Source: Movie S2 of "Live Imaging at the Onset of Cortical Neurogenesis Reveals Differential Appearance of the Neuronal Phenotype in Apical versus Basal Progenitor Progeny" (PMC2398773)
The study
The authors film progenitors in slices of embryonic mouse dorsal telencephalon to compare the behaviour of those dividing on the apical and basal sides of the ventricular zone, and of their daughter cells.

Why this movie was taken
It is an example of one tracked progenitor. The slice (500 µm thick, cultured) is from an E10.5 Tis21-nucGFP/Tubb3-mGFP double transgenic embryo. Both reporters are GFP, shown in white: nuclear GFP marks neurogenic progenitors and can be inherited by their daughters; membrane GFP (plasma membrane and Golgi) marks neurons. Nuclear GFP spreads into the cytoplasm during mitosis. Single panel, two-photon, maximum projection of selected planes 2.7 µm apart, one stack every 10 min, 27 frames. No clock or scale bar is visible in the supplied frames. In the paper's matching figure the apical (ventricular) surface is down. Red and green arrowheads are drawn on; their colours are not explained.

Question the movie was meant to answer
What do the tracked progenitor and any daughter cells do over time, where do their nuclei go, and does neuronal membrane GFP appear in any of them?

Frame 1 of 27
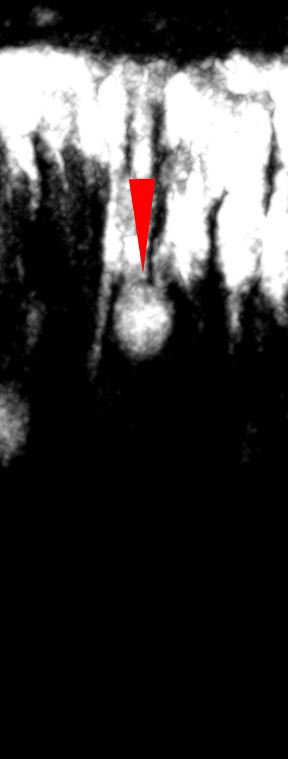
The dorsal telencephalon at E10.5 is a pseudostratified neuroepithelium just beginning to make neurons. Its progenitors span from the ventricular (apical) surface toward the pial (basal) side. In these cells, nuclei normally replicate DNA basally, descend in G2 and divide at the ventricle, where centrosomes are anchored to the apical endfoot. Other work shows that some neurogenic progenitors instead divide away from the ventricle, typically giving two neurons. Tis21-nucGFP picks out progenitors committed to neurogenic division, and Tubb3-mGFP outlines neurons, so following one cell tests where it divides and what its daughters become.

At this point neurons already form a dense basal layer beneath the pia, their membrane GFP saturated and tapering processes reaching apically. Just apical to them sits the tracked progenitor, whose round nuclear GFP signal lacks any clear neuronal membrane outline. The wide dark territory below is probably not empty, but packed with unlabelled, mostly Tis21-negative proliferating progenitors; a second GFP-positive body lies somewhat deeper at the edge.

The tracked nucleus is thus in the basal ventricular zone. Its roundness could mean interphase or a cell rounding for mitosis, and because both reporters are GFP, one frame cannot tell whether it will descend to divide or divide here.

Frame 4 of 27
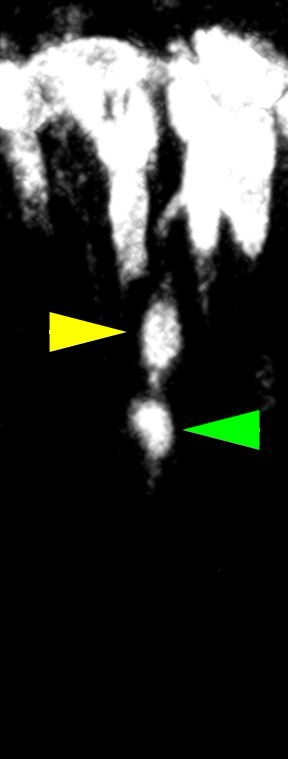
The progenitor has divided in the basal ventricular zone, close to the neuron layer and without descending to the ventricle. This settles the earlier question: its round shape was most likely mitotic rounding. It stayed a large, evenly filled sphere ten minutes later, as expected once nuclear envelope breakdown releases Tis21-nucGFP into the cytoplasm. The rounded cell did shift apically by about three-quarters of its diameter in those ten minutes, while the pial edge moved only about a fifth as far. An adjacent neuronal process shifted with it, so local tissue movement may contribute, but general drift does not explain it. By now the pair's midpoint lies roughly one cell diameter farther from the pial edge than the mother did.

By the third stack two smaller daughters sat one above the other, so the spindle must have aligned roughly apicobasally by anaphase. Both inherited nuclear GFP at similar brightness.

In the last ten minutes the daughters elongated and moved apart, each tapering away from its sister and joined by a thin strand. That strand may be a midbody bridge or a process containing residual cytoplasmic GFP. Neither daughter shows a distinct Tubb3-mGFP outline, so neuronal identity is still open.

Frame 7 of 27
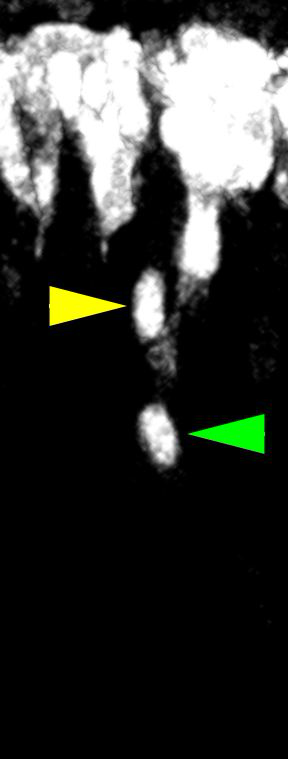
The sisters finish exiting mitosis and their nuclei move apart along the apicobasal axis. Most of the separation comes in the first ten minutes, with little net change by the last stack. The upper daughter approaches the neuron layer farther than drift of the pial edge explains, while the lower shifts slightly apically and then holds, with no sustained descent toward the ventricle.

Both nuclei become compact, smooth ovals as the faint tails and connecting strand largely fade. This fits reformed nuclear envelopes re-importing Tis21-nucGFP, and favours residual cytoplasmic GFP as the strand's signal; it cannot show when abscission occurs. Their elongation probably reflects confinement among radially aligned neighbours.

A faint, meshed patch now lies just apical to the upper daughter. It could be emerging Tubb3-mGFP membrane or Golgi, but it seems to continue from a neighbouring neuron's process, so overlap in the projection is equally plausible. Neither daughter has a clear neuronal outline.

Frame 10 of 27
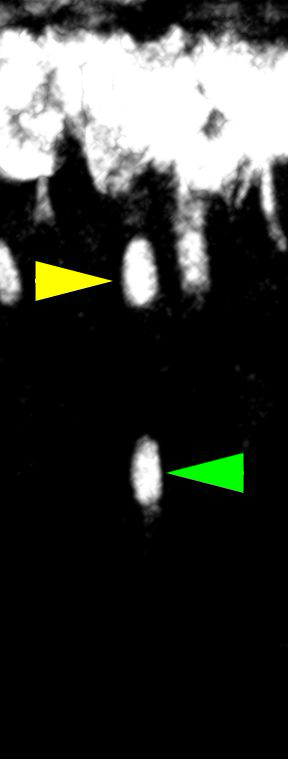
The sisters are now migrating in opposite directions rather than just settling after division. Their separation grew by about half over thirty minutes: slowly at first, then with a clear step in the last ten. The lower sister's first apical step was matched by the neighbouring neuron but not by the pial edge or the upper sister, so it could be local tissue movement or its own descent. Afterwards the upper nucleus climbed toward the neuron layer by about half its length, several times farther than that neighbour, while the lower one took a second apical step and finished nearer the ventricle, a modest descent not evident earlier.

A wisp of GFP briefly extended basally from the upper daughter, and a faint tail trails apically from the lower one. These may be radial processes, with motors moving each nucleus along microtubules, though displacement by crowded neighbours could contribute. So soon after mitosis, the lower nucleus's descent is unlikely to be the usual G2 return.

The faint patch stayed with the neighbouring neuron's process instead of following the upper daughter, favouring projection overlap. Neither sister yet shows convincing Tubb3-mGFP.

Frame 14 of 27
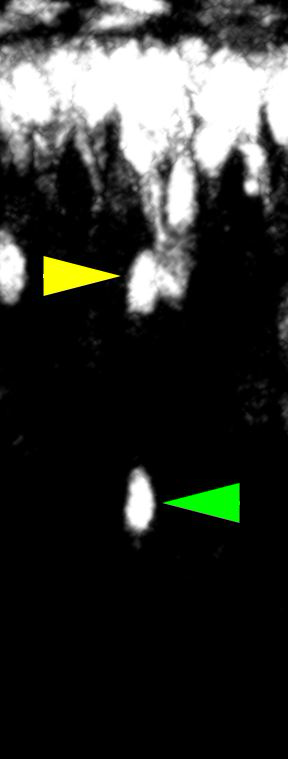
The sisters now behave differently: the apical one keeps descending in a stepwise way, while the basal one stalls below the neuron layer. About half of the apical sister's extra travel, itself roughly half a nuclear length, falls in one ten-minute step between the third-last and second-last stacks, with smaller moves on either side. The basal sister moves no more than the pial edge, so its earlier climb has not continued. The apical tail of the lower cell shrinks to a trace, which leaves a radial process plausible but unproven.

Beside the upper sister, a neighbouring GFP-bright cell climbs into the neuron layer over the last thirty minutes, most of the way in that same ten-minute step. This resembles somal translocation, in which a nucleus is pulled along a basal process, and shows that basal movement is possible in this tissue.

As that cell leaves, a meshed body with a basal process appears against the upper sister, faintly at first and then clearly. This is probably neuronal membrane, but it could be the neighbour's trailing part, another neuron overlapping in projection, or the sister's own Tubb3-mGFP. The images so far cannot separate these.

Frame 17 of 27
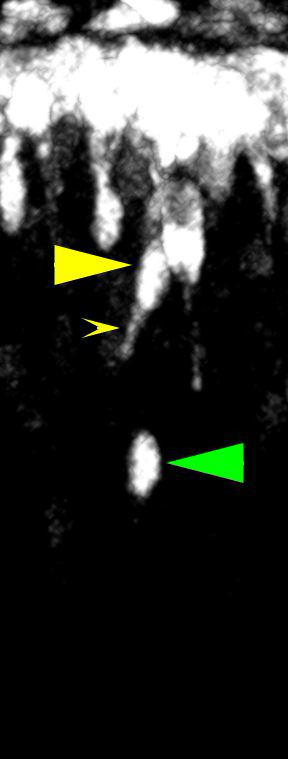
The apical sister has reversed and now moves basally, so its earlier descent was not a committed return to the ventricle. Its nucleus climbs about 0.6 of its own length at a nearly even pace over thirty minutes, while the pial edge barely shifts. The basal sister's nucleus rises only slightly, so the gap between them narrows.

The basal sister elongates and shows a slender apical process, hinted at ten minutes earlier and clear in the last stack. With Tis21-nucGFP confined to the nucleus, this is probably Tubb3-mGFP reaching its membrane, the first good sign of neuronal differentiation; residual cytoplasmic GFP is an alternative. Other GFP-bright cells appear nearby in the same stack, so a change in sampled depth may have revealed the process rather than sudden growth.

The meshed body now sits basal to this sister with its own trailing apical process, favouring a separate overlapping neuron. The apical sister still shows only nuclear signal.

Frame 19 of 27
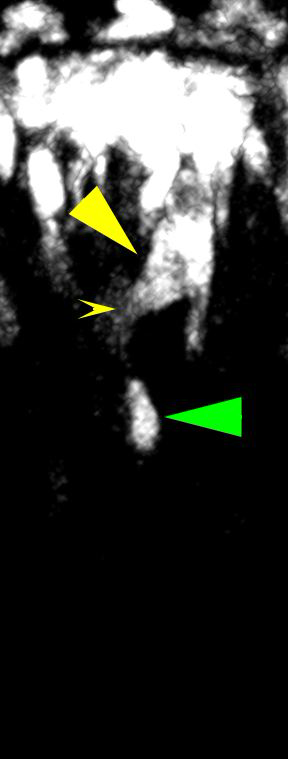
The apical sister continues its basal climb, which now looks like sustained migration toward the neuron layer rather than a brief reversal. Its nucleus rises by roughly three-quarters of its length, mostly in the first ten minutes and more slowly afterwards, while the pial edge shifts slightly the other way, so drift cannot explain it. The nucleus ends tapered at its basal end, consistent with being pulled or squeezed along a narrow radial path. It is also somewhat dimmer, perhaps from reporter dilution or a shift in depth, and shows no neuronal outline.

The basal sister makes little clear net advance. Its slender apical process becomes a shorter, broader cone with a faint tail, as if partly retracting, and its body looks increasingly meshed. This strengthens the case for Tubb3-mGFP at its membrane, but the adjoining neuron now overlaps it so closely that the signal cannot be cleanly assigned. That neuron's own trailing process also shortens and thickens by the last stack, consistent with retraction.

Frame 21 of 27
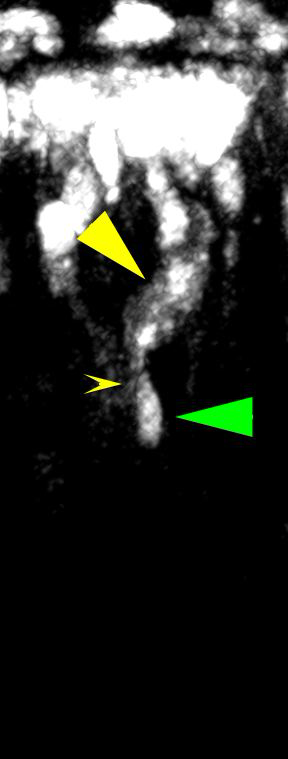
The basal sister now looks like a neuron with a polarised membrane and probably a Golgi facing the ventricle. Its meshed body re-forms a distinct slender apical process by the next stack. A compact bright spot appears in the apical part of the body and lies at the process base ten minutes later, as the body lengthens. Tubb3-mGFP labels Golgi as well as plasma membrane, so this spot is plausibly the Golgi, though a neighbour's membrane overlapping in projection is not excluded. The adjoining bright neuron separates basally and its trailing process fades to a trace. The quick return of the apical process weakens my earlier reading of retraction.

One feature counts against a simple reading. As the marked body emerges from the overlap it dims by about a third and shows no separate bright nucleus, although the basal sister carried one half an hour earlier. In a companion movie of this study, daughters that became neurons kept bright nuclear GFP for about three hours. Rapid loss of Tis21-nucGFP is therefore less likely than a nucleus outside the sampled planes, or a mix-up with the adjoining neuron while the two overlapped.

The apical sister's climb stalls: its nucleus barely moves while the pial edge and the basal sister shift apically, which suggests partly tissue drift. The basal sister's process now meets the apical nucleus's tapered end, but projection cannot show whether they touch or merely overlap. The apical sister still lacks a neuronal outline.

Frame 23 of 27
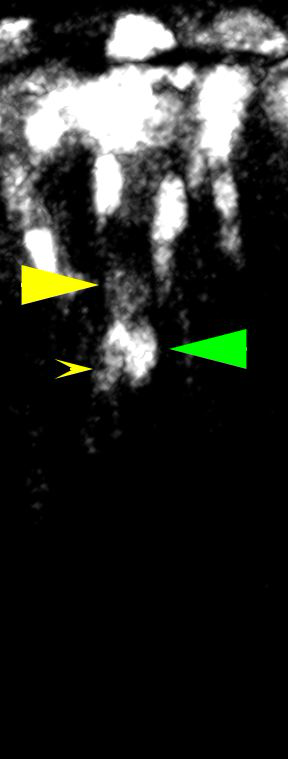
The apical sister's nucleus resumes its basal climb and catches up with its sibling, so the stall I described was only a pause. It rises by about one nuclear length over twenty minutes, faster in the second half even as the pial edge shifts apically, which points to active transport or squeezing rather than drift. Its signal also brightens, so the earlier dimming probably came from sampled depth rather than reporter dilution.

The basal sister's body holds its level while its apical process, followed by the authors' small arrowhead, passes beside the climbing nucleus and ends in a small swelling. The two had therefore been overlapping rather than joined tip to tip. The swelling then dims, leaving a shorter stub with faint specks apical to it, from retraction or loss from the sampled planes.

The basal sister's body fades but separates clearly from the adjoining neuron, supporting membrane signal of its own. The apical nucleus now overlaps the probable Golgi, so its patchy look is not evidence of Tubb3-mGFP.

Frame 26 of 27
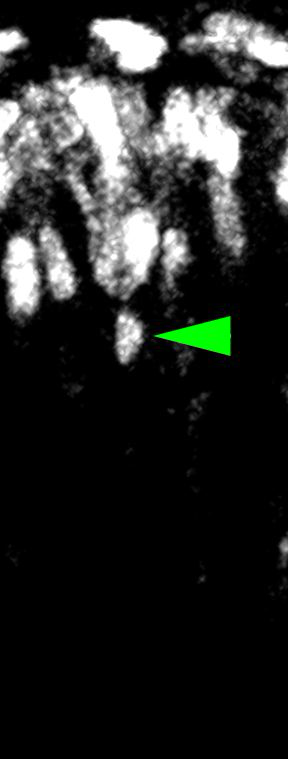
The apical sister stays just below the neuron-rich zone, its basal climb slowing and becoming uneven. Its nucleus rises slightly, then more clearly by the next-to-last stack, and then gives back part of that gain. Because the neuron layer shifts slightly apically, there is still a modest net advance relative to the tissue, about a third of a nuclear length. Once separated from the overlapping membrane, the nucleus is a small oval without a neuronal outline. It may lag its sister in switching on Tubb3-mGFP, or may not be becoming a neuron. The authors mark it differently from its sister. In companion movies of this study, the sister's type of arrowhead is used for neurons, and the type on this cell for daughters showing only nuclear signal, so they probably saw no neuronal membrane here.

The basal sister's meshed body brightens briefly and its short apical process persists for ten minutes. The process is then lost from view and the authors stop marking the cell, although a faint body and the probable Golgi spot still lie just basal to the apical nucleus for that stack. Retraction and a change in sampled depth both remain possible. In the last stack a larger meshed body with a basal process lies just basal to the apical sister. This resembles a young neuron and may be the basal sister, but an abruptly appearing bright nucleus overlaps it, so its identity is uncertain.

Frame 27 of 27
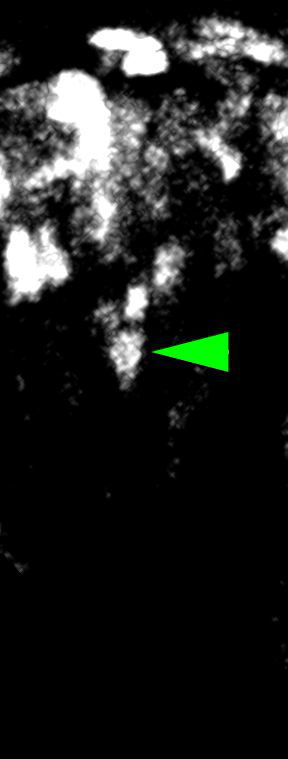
The apical sister remains near the basal side of the ventricular zone and still gives no convincing sign of neuronal membrane. Its signal is slightly wider than ten minutes earlier, with a tapered apical tip, and a faint patch lies just basal to it. Its centre is only about 5% dimmer than the zone around it, and its graininess is the same as in the previous stack and no greater than in other GFP-bright bodies nearby. The mottled look therefore need not be Tubb3-mGFP around the nucleus. The large meshed body and bright nucleus just basal to it vanish and the neuron layer's signal becomes sparse and grainy, so sampled depth or signal quality probably changed. The compact bright body now basal to it may be a nucleus, a Golgi or another cell's membrane. The cell's small apical displacement is not a clear descent.

The basal sister cannot be identified, so its final position stays open. Overall, a basal division gave two daughters that were not seen to return to the ventricle over about four hours, although only the apical one could be followed to the end. The basal one probably became a neuron, while the apical one kept only clear nuclear signal. Either a delayed second neuron or a different fate remains possible.

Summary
In the early cortical wall, progenitors lie between the ventricle and a basal neuron layer. Most divide at the ventricle, but this Tis21-nucGFP-positive progenitor rounded and divided near the neurons. The rounded cell shifted apically by about three-quarters of its diameter in the first ten minutes, more than the pial edge moved, but did not descend to the ventricle. It was a single sphere at 0–10 min and two daughters, stacked apicobasally, by 20 min. Both inherited nuclear GFP, and their nuclei became compact as the faint connecting strand largely faded by 60 min.

The sisters then separated. The basal one approached the neuron layer by 90 min and then stalled. The apical one descended in steps until about 130 min, reversed, and climbed from about 140 to 220 min with a pause near 200 min, returning close to its mother's depth. Tissue drift cannot explain most of this climb, so motor transport or squeezing by neighbours is likely.

From 160 min the basal sister showed an apical process, and near 200 min a probable Golgi, consistent with Tubb3-mGFP expression. Its bright nucleus was no longer distinct after it overlapped a neighbouring neuron, which leaves some doubt about its tracking. It could not be identified confidently by 260 min. The apical sister showed clear nuclear signal but no convincing neuronal membrane through to the end.

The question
The movie answers this partly. It clearly shows a basal division giving two daughters (frames 1–4). Their nuclei first separate (frames 4–14), then the apical one climbs back beside its sister (frames 17–23). The apical nucleus was not seen reaching the ventricle or dividing again. Neuronal membrane GFP probably appears in the basal sister: its process is clear in frame 17 and its meshed, polarised body in frames 20–23. It is not convincingly seen in the apical sister; the mottled look in frame 27 is no greater than in other bright bodies nearby. The authors' arrowheads fit this: in companion movies the type on the basal sister marks neurons, and the type on the apical sister marks daughters with nuclear signal only. One neuron and one daughter of undetermined fate is the best-supported outcome. Because both reporters are GFP and cells overlap in projection, a late second neuron is not excluded. The basal sister's final position is unknown.

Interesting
The apical sister made a detour, descending before climbing back. It might have been pushed apically by division or crowding and then drawn basally through a retained or new process. A neuron in a companion movie also moves apically and then reverses, and in zebrafish retina nuclear movement outside the brief pre-mitotic descent is largely stochastic (PMC2791877). I am fairly sure of the reversal, but not its cause. Sparse membrane labelling could reveal processes, and acute myosin II, dynein or kinesin inhibition could test force generation.

The basal sister probably became neuronal while the apical one showed no convincing neuronal signal for about four hours after division. This could reflect unequal inheritance, different surroundings, a delayed neuron, a non-neuronal fate, or simply detection limits. In a companion movie both daughters of a basal division become neurons, so a difference between sisters is not the only outcome. My confidence is moderate. Spectrally separate reporters, followed longer across many sister pairs, would show whether position predicts timing or fate.

The basal sister's apical process appeared, shortened, re-formed, ended in a swelling near 210 min and later faded from view. This could be exploratory growth and retraction, or withdrawal of an apical attachment. I am fairly sure the marked process changed, but sampled depth or a mix-up with the overlapping neuron may explain some of this. Faster full-depth imaging with membrane, centrosome and microtubule markers could distinguish these.

